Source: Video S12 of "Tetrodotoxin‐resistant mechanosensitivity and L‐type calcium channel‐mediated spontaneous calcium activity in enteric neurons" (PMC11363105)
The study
The authors image calcium in the enteric nervous system (the nerve network of the gut wall) in explanted mouse guts from embryo to adult, and test how it responds to drugs and to mechanical stimulation.

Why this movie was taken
It extends a pinching test, first done on fetal gut, to adult colon. The caption says two pinches are made; their times are not given. No drug is mentioned; a companion video uses tetrodotoxin. The fetal assay used a blunt glass probe about 0.3 mm wide, moved by hand; pinching often shifted the sample slightly out of focus. In the tetrodotoxin test the pinch was a few millimetres from the imaged field; whether that holds here is unclear. Mice express the calcium reporter GCaMP6f (grey, brighter when calcium rises) in neural crest derivatives (neurons, glia, progenitors); in some animals smooth muscle also expresses it. Single panel, spinning disk confocal, ×10 objective, about 2 frames per second; printed clock 00:00 to 02:54, apparently min:s. Scale bar 100 µm.

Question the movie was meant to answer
Does calcium in the enteric nervous system of adult colon change when the gut is pinched, and if so, when and where?

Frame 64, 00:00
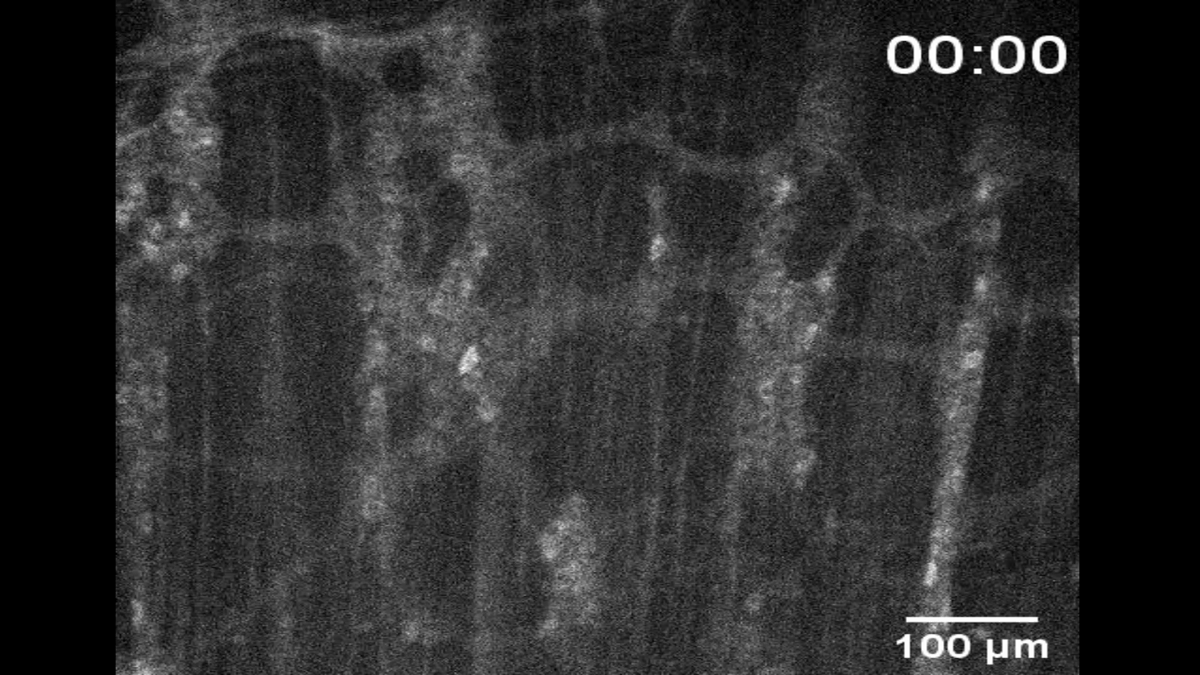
The tissue is the enteric nervous system of an adult mouse colon, most likely its myenteric plexus, which lies between the two muscle layers. Neurons and glia cluster into elongated ganglia, seen here as roughly parallel bands of GCaMP6f-positive cells, and fibre tracts bridge the bands and enclose meshes of unlabelled tissue. The finer parallel strands between ganglia are probably nerve fibres or glial processes running along muscle; if so, the ganglia lie along the circular muscle, as is usual in mouse colon.

In other work, enteric neurons that sense distortion fire action potentials, calcium enters through voltage-gated channels, and synapses pass the activity to interneurons and motor neurons that contract or relax muscle. Glia can follow with slower calcium release, often triggered by ATP. A pinch tests whether such a response occurs here, and whether it stays local or travels along the network.

At this moment the network looks mostly quiet: ganglia and tracts glow dimly, and only scattered cell bodies, about 10–20 µm across, stand out. One frame cannot tell whether those cells are active, hold higher resting calcium or simply express more reporter, nor whether they are neurons or glia. The spaces between ganglia stay dark, so muscle contributes little obvious signal.

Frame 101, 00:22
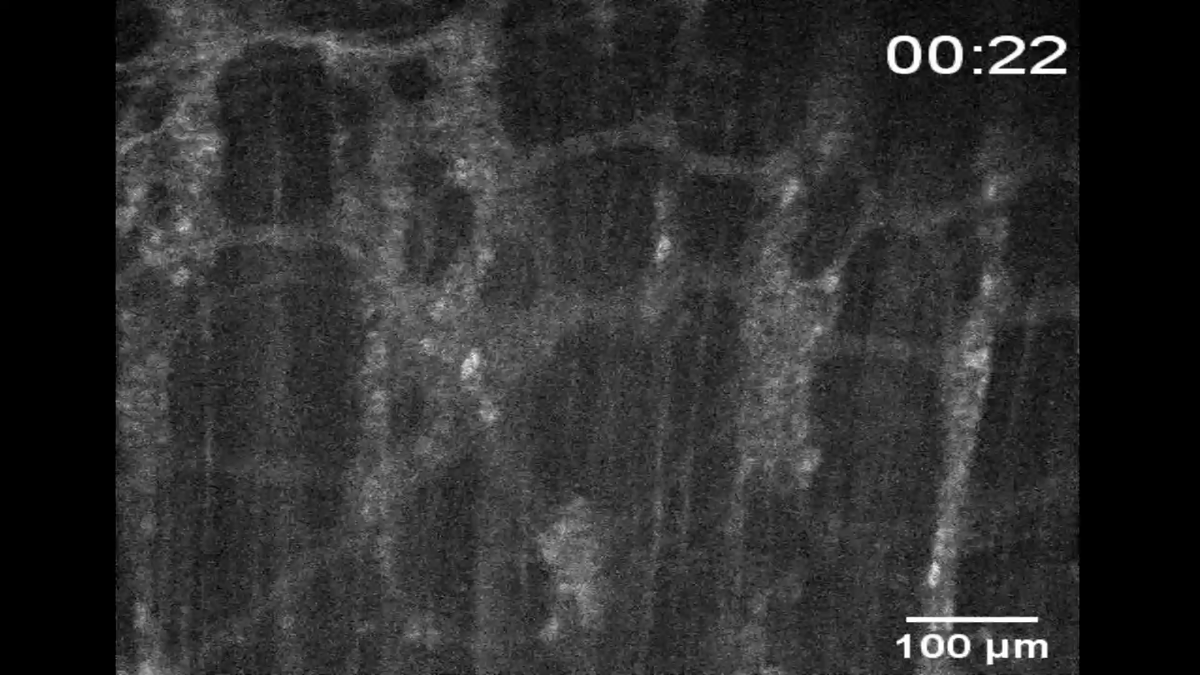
The network stays at rest while the gut wall moves rhythmically. No ganglion, tract or group of cells shows a calcium rise that stands out from flicker, and nothing travels along the plexus. The same scattered cell bodies stay bright, including the pair in the central ganglion and those along the narrow ganglion nearest the edge. This partly settles the earlier doubt. In other work, a GCaMP6f signal from a brief burst of spikes fades within about a second or a few, so cells bright for 22 s more likely have strong expression or high resting calcium, although sustained firing remains possible.

The central and narrow ganglia swing roughly 5–15 µm along their length about every 5 s, while the broad ganglion moves only a few micrometres. Such regular, uneven motion fits muscle contracting on its own pacemaker better than handling. In mouse colon, interstitial cells of Cajal at the submucosal border fire at about 15 cycles per minute and pace nearby muscle (PMC7806270), not far from the 11–12 per minute seen here. The swings recur without ganglionic flashes, so this stretch probably serves as baseline.

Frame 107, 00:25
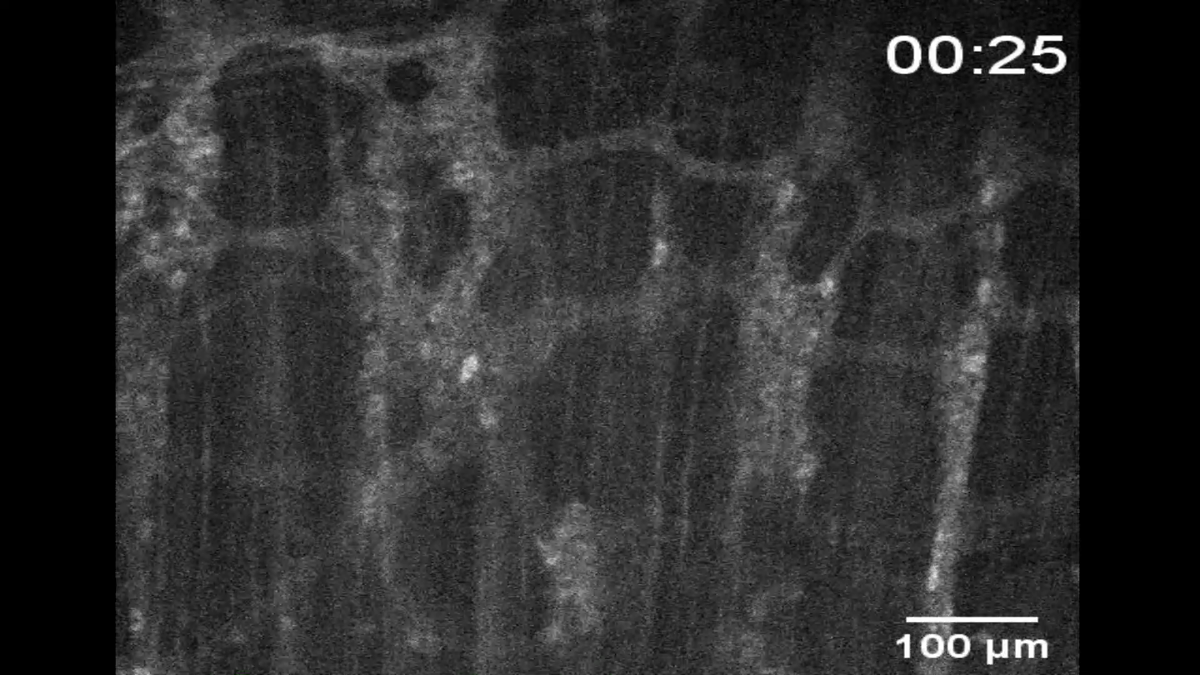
The plexus remains at rest. Over these three seconds, followed at about two frames per second, no ganglion or group of cells shows a calcium rise that lasts, spreads or clearly exceeds the flicker, and the connecting tracts stay dim. This close sampling makes a missed network-wide burst unlikely here, although single action potentials in a few cells could still be lost in the noise.

The bright cells in the central and narrow ganglia keep their signal throughout, which further favours strong reporter expression or high resting calcium over brief spiking. The wall makes another of its roughly 5 s swings: the narrow ganglion moves about 9 µm along its length and starts back, while the broad ganglion hardly moves. Cells in the ganglion at the opposite edge become slightly better defined, which a small change of focus during this movement explains better than activation. No response to a pinch is evident yet.

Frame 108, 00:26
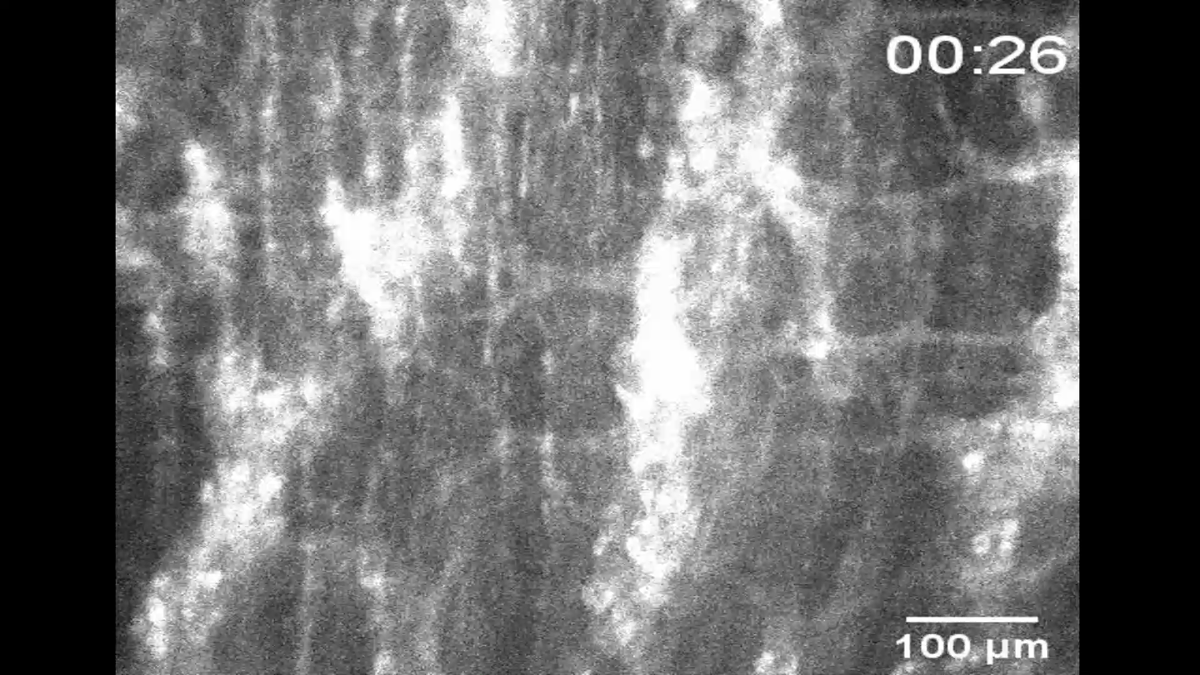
The plexus abruptly leaves rest: within about a second, signal more than doubles across the whole field. One central ganglion is so bright that its cells merge, while elsewhere individual cell bodies stand out, some as rings around darker centres, probably nuclei. Fibre tracts and fine strands brighten too. The first pinch probably falls here, because the tissue also lurches so far that ganglia cannot be matched one to one with those of a second ago.

Ganglia and meshes brighten by about the same factor, roughly 2.3-fold. A purely neural volley should favour ganglia, so squeezing, refocusing, out-of-focus light or muscle calcium probably adds to the flash. A calcium rise in the ganglia remains likely. In other work, deformed mouse colon neurons fire at once and mostly for about a second, even with synaptic transmission blocked (PMC3388088), so mechanosensitive endings could respond this fast, whereas slow glial release alone would not. With everything already bright, no direction of spread can be read, and whether muscle contraction adds to the lurch remains open.

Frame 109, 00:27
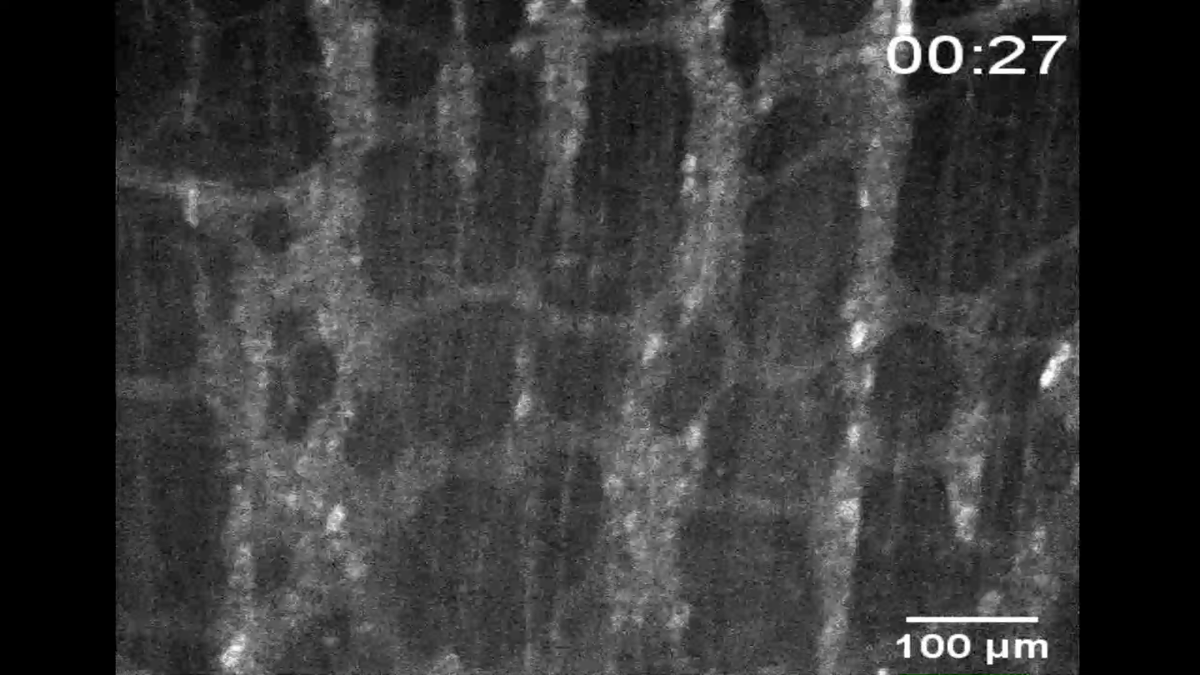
The lurch ends and the flash collapses within about a second, but neither the tissue nor its signal fully returns to the earlier state. The familiar arrangement is recognisable, with the pair in the central ganglion, the row along the narrow ganglion and both mesh holes, yet it now sits about 155 µm from where it was: roughly 120 µm along the ganglia and 100 µm across them. Previously hidden ganglia have come into view. Displacement by the probe with incomplete recoil explains this better than a sustained muscle contraction, because neighbouring ganglia have moved together.

The matched ganglia stay brighter than before the pinch, by about 10–25% in the broad ganglion and the central body, and the meshes between them brighten as well. Residual calcium in neurons, glia or muscle could cause this, but uneven illumination at the new position and a focus change could contribute. No single cell in the matched ganglia has clearly switched on. An elongated bright pair beyond the narrow ganglion may be active, but it was outside the field before. Whether these ganglia responded during the flash is open, and later reactions should now be readable.

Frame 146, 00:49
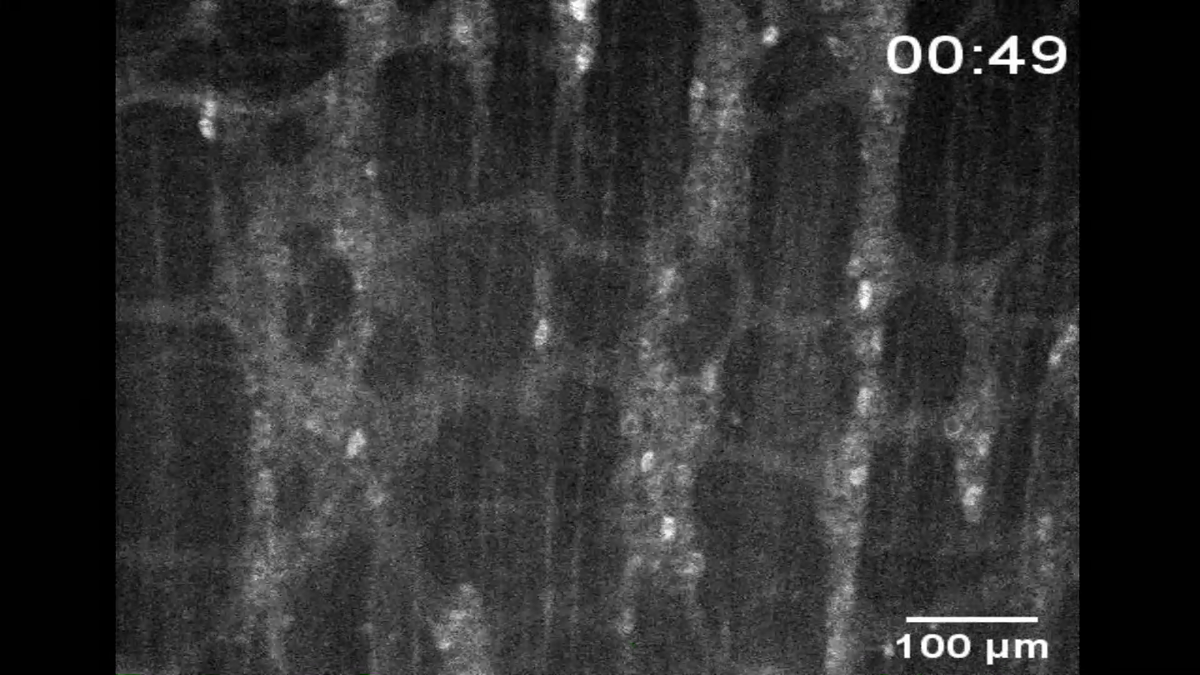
Scattered ganglion cells now raise calcium asynchronously, beginning within a few seconds of the presumed pinch; this is the clearest cellular response so far. The tissue slides back partway until about 00:30 and then stays nearly still, so the same cells can be followed. A cell low in the narrow ganglion and the pair in the upper central ganglion are lit by about 00:32, and cells beside the mesh hole in the broad ganglion by 00:34. The number lit peaks at about 00:35–00:40, with a few dozen cells over several ganglia. A cell in the central ganglion stays bright from 00:36 and a pair on the adjoining tract from 00:35, both to the end of this stretch; the cells at the hole mostly fade by 00:42, and another low in the central ganglion stands out from about 00:42.

Many neighbours stay dim and no ordered front crosses the plexus. The near-silent baseline favours recruitment by the pinch, though spontaneous activity is possible. Long signals fit sustained neuronal firing or slow glial calcium release, perhaps ATP-driven; cell shape cannot decide. Meanwhile the raised diffuse signal of ganglia and meshes declines slowly, which would fit calcium clearing or tissue returning toward its former position.

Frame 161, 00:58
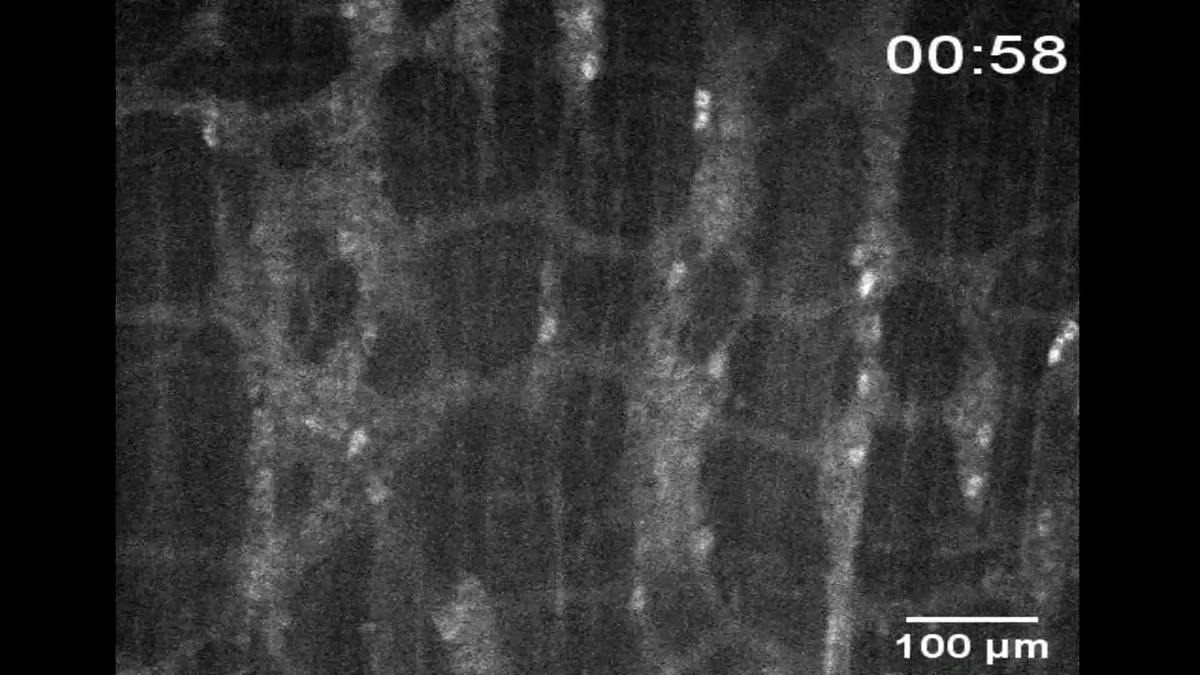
The scattered response wanes while some ganglion cells raise calcium in short, repeated bursts, about half a minute after the presumed pinch. By 00:55 fewer than half as many cells are lit as at 00:39. At the end of the field beyond the narrow ganglion, an elongated cell or tight pair, already bright just after the lurch, brightens at 00:51, dims by 00:52, brightens again at 00:53, dims, and is bright once more at 00:58. The pair in the upper central ganglion, among the first to respond, flashes at 00:51 and again at 00:58. Nearby cells hold steady, so focus changes alone hardly explain this. Rises and falls within a second or two fit neurons firing intermittent bursts better than slow glial release.

The long-lit central-ganglion cell fades by about 00:51, as does the cell low in that ganglion, and the tract pair fades by about 00:53; these longer signals could be glial or sustained firing. The activity stays patchy, with no wave. By 00:58 the lower central ganglion has blurred as the tissue shifts, so its dimmer cells need not be quieter.

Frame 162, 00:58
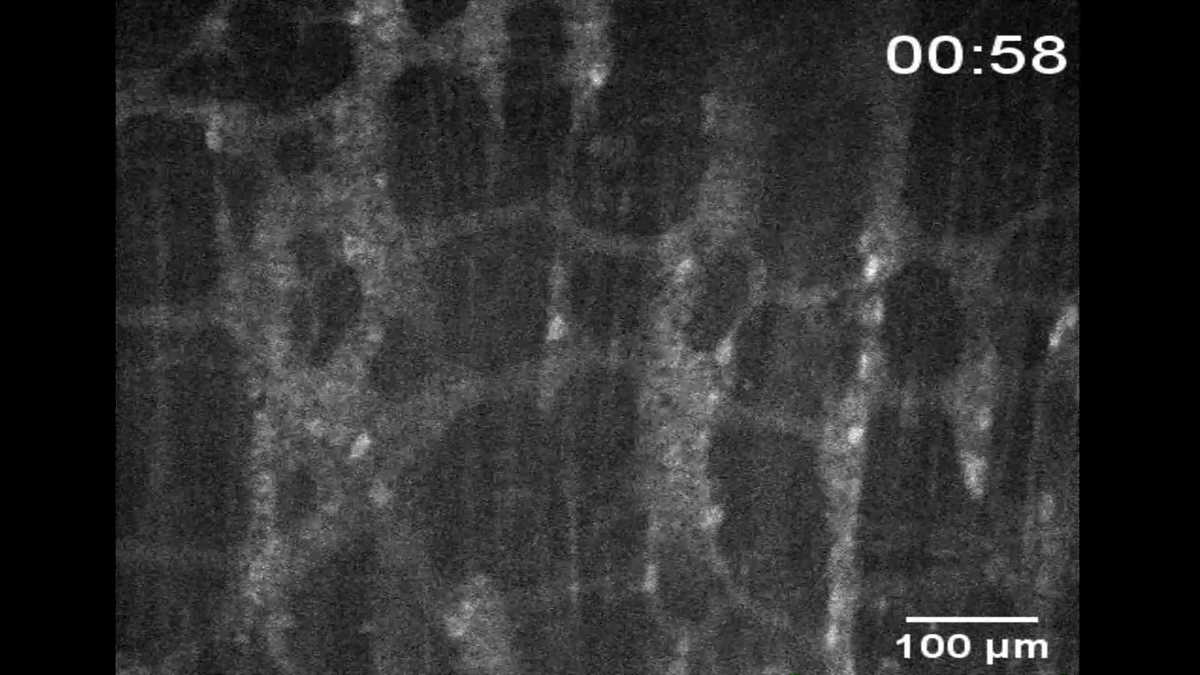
The gut wall deforms unevenly within about half a second. The central ganglion shortens by roughly 5% along its length, its lower cells moving about 15–20 µm toward its upper end and the narrow ganglion's cells shifting the same way, while the broad ganglion barely moves. Because neighbouring regions move by different amounts, this is local strain rather than drift of the whole sample. If the ganglia lie along circular muscle, a brief contraction, perhaps driven by the bursting neurons, would fit; so would the probe starting a second pinch, and this half-second cannot separate them.

No new burst of GCaMP6f signal accompanies the strain. The upper central pair dims sharply, fast enough for the end of a short neuronal burst, but the tissue around it also softens, so defocus may contribute. The lower central ganglion sharpens again without strongly lit cells, so the earlier blur was probably not hiding much activity there.

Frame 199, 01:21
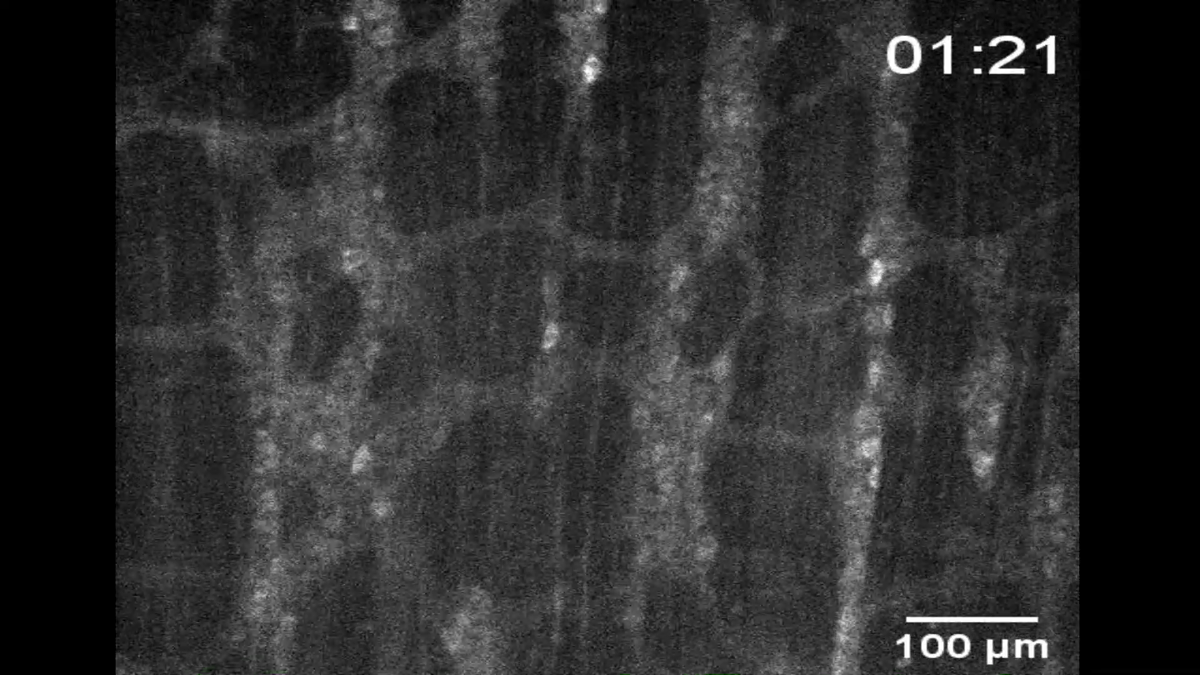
Single ganglion cells still raise calcium in turn, with no volley across the plexus, more than 40 s after the presumed pinch, and several are cells that responded earlier. At 01:05 a cell beside the bright one in the short ganglion near the upper field edge lights and stays on for about 6 s. By 01:10 the cell at the upper end of the small ganglion beyond the narrow one stands out, as it did at 00:34. From 01:11 the narrow-ganglion cell that was lit in the first seconds after the pinch lights again, and from about 01:15 so does the central-ganglion cell lit from 00:36 to 00:50. All are dim by 01:21. Neighbours stay steady, so defocus is an unlikely cause. Signals lasting several seconds could be longer neuronal bursts or glia, and could be pinch-evoked or spontaneous.

The central ganglion first shortens further, to about 14% below its length before the contraction by 00:59, then regains more than half of this by 01:00 and nearly all by 01:05. Such a twitch with a slower tail fits circular muscle contracting and relaxing better than handling. No second pinch is evident.

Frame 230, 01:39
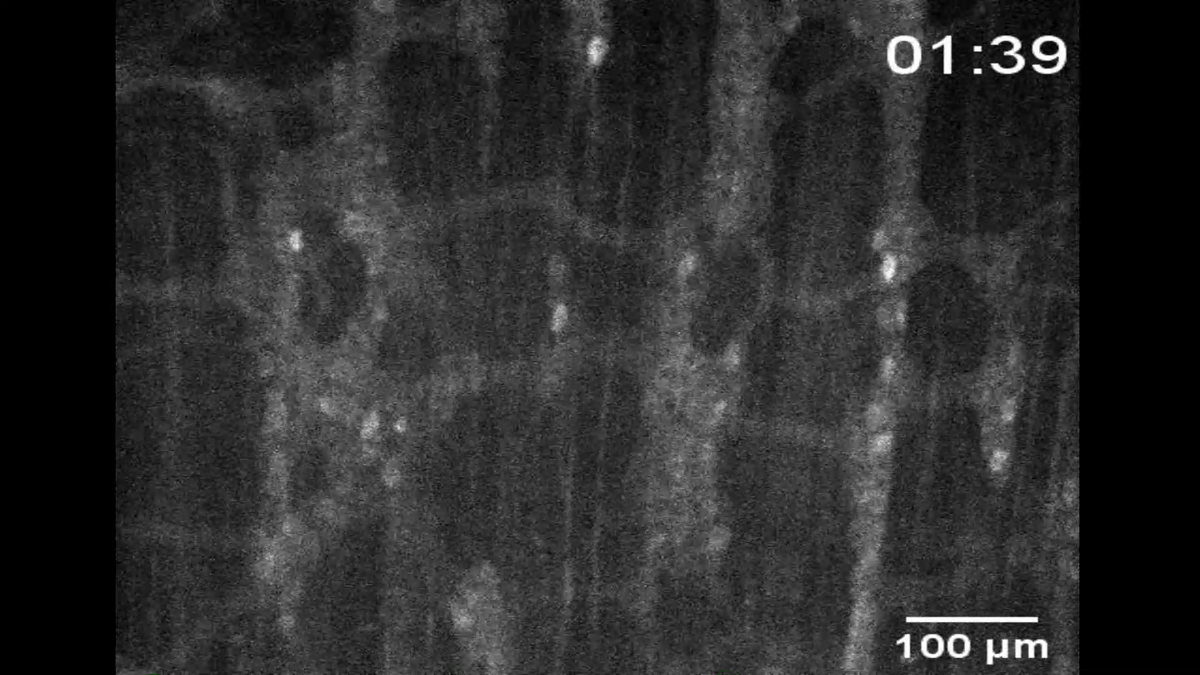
The wall swings strongly again while the broad ganglion's cell beside its mesh hole fires calcium repeatedly. The cell, which also lit after the first presumed pinch, is bright at 01:23–01:26, dim from 01:27 through 01:36, and bright again at 01:39, when a small cell lower in the broad ganglion also stands out. Most neighbours hold their signal in the same shifting tissue, so refocusing alone is an unlikely cause. Separated signals suggest intermittent neuronal bursts, although glia are not excluded. The plexus shows no volley or wave, and a minute after the presumed pinch this may be spontaneous activity.

The narrow ganglion moves about 50 µm along its length and back, then makes two swings of about 20 µm, with turning points at 01:23, 01:30 and 01:36; the broad ganglion moves about half as far in the first swing. The 6–7 s interval resembles the roughly 5 s rhythm before the pinch, so the swings are probably rhythmic muscle contraction rather than handling or recoil, only larger at first. They recur without matching ganglionic flashes and could be paced by interstitial cells of Cajal. No second pinch is evident.

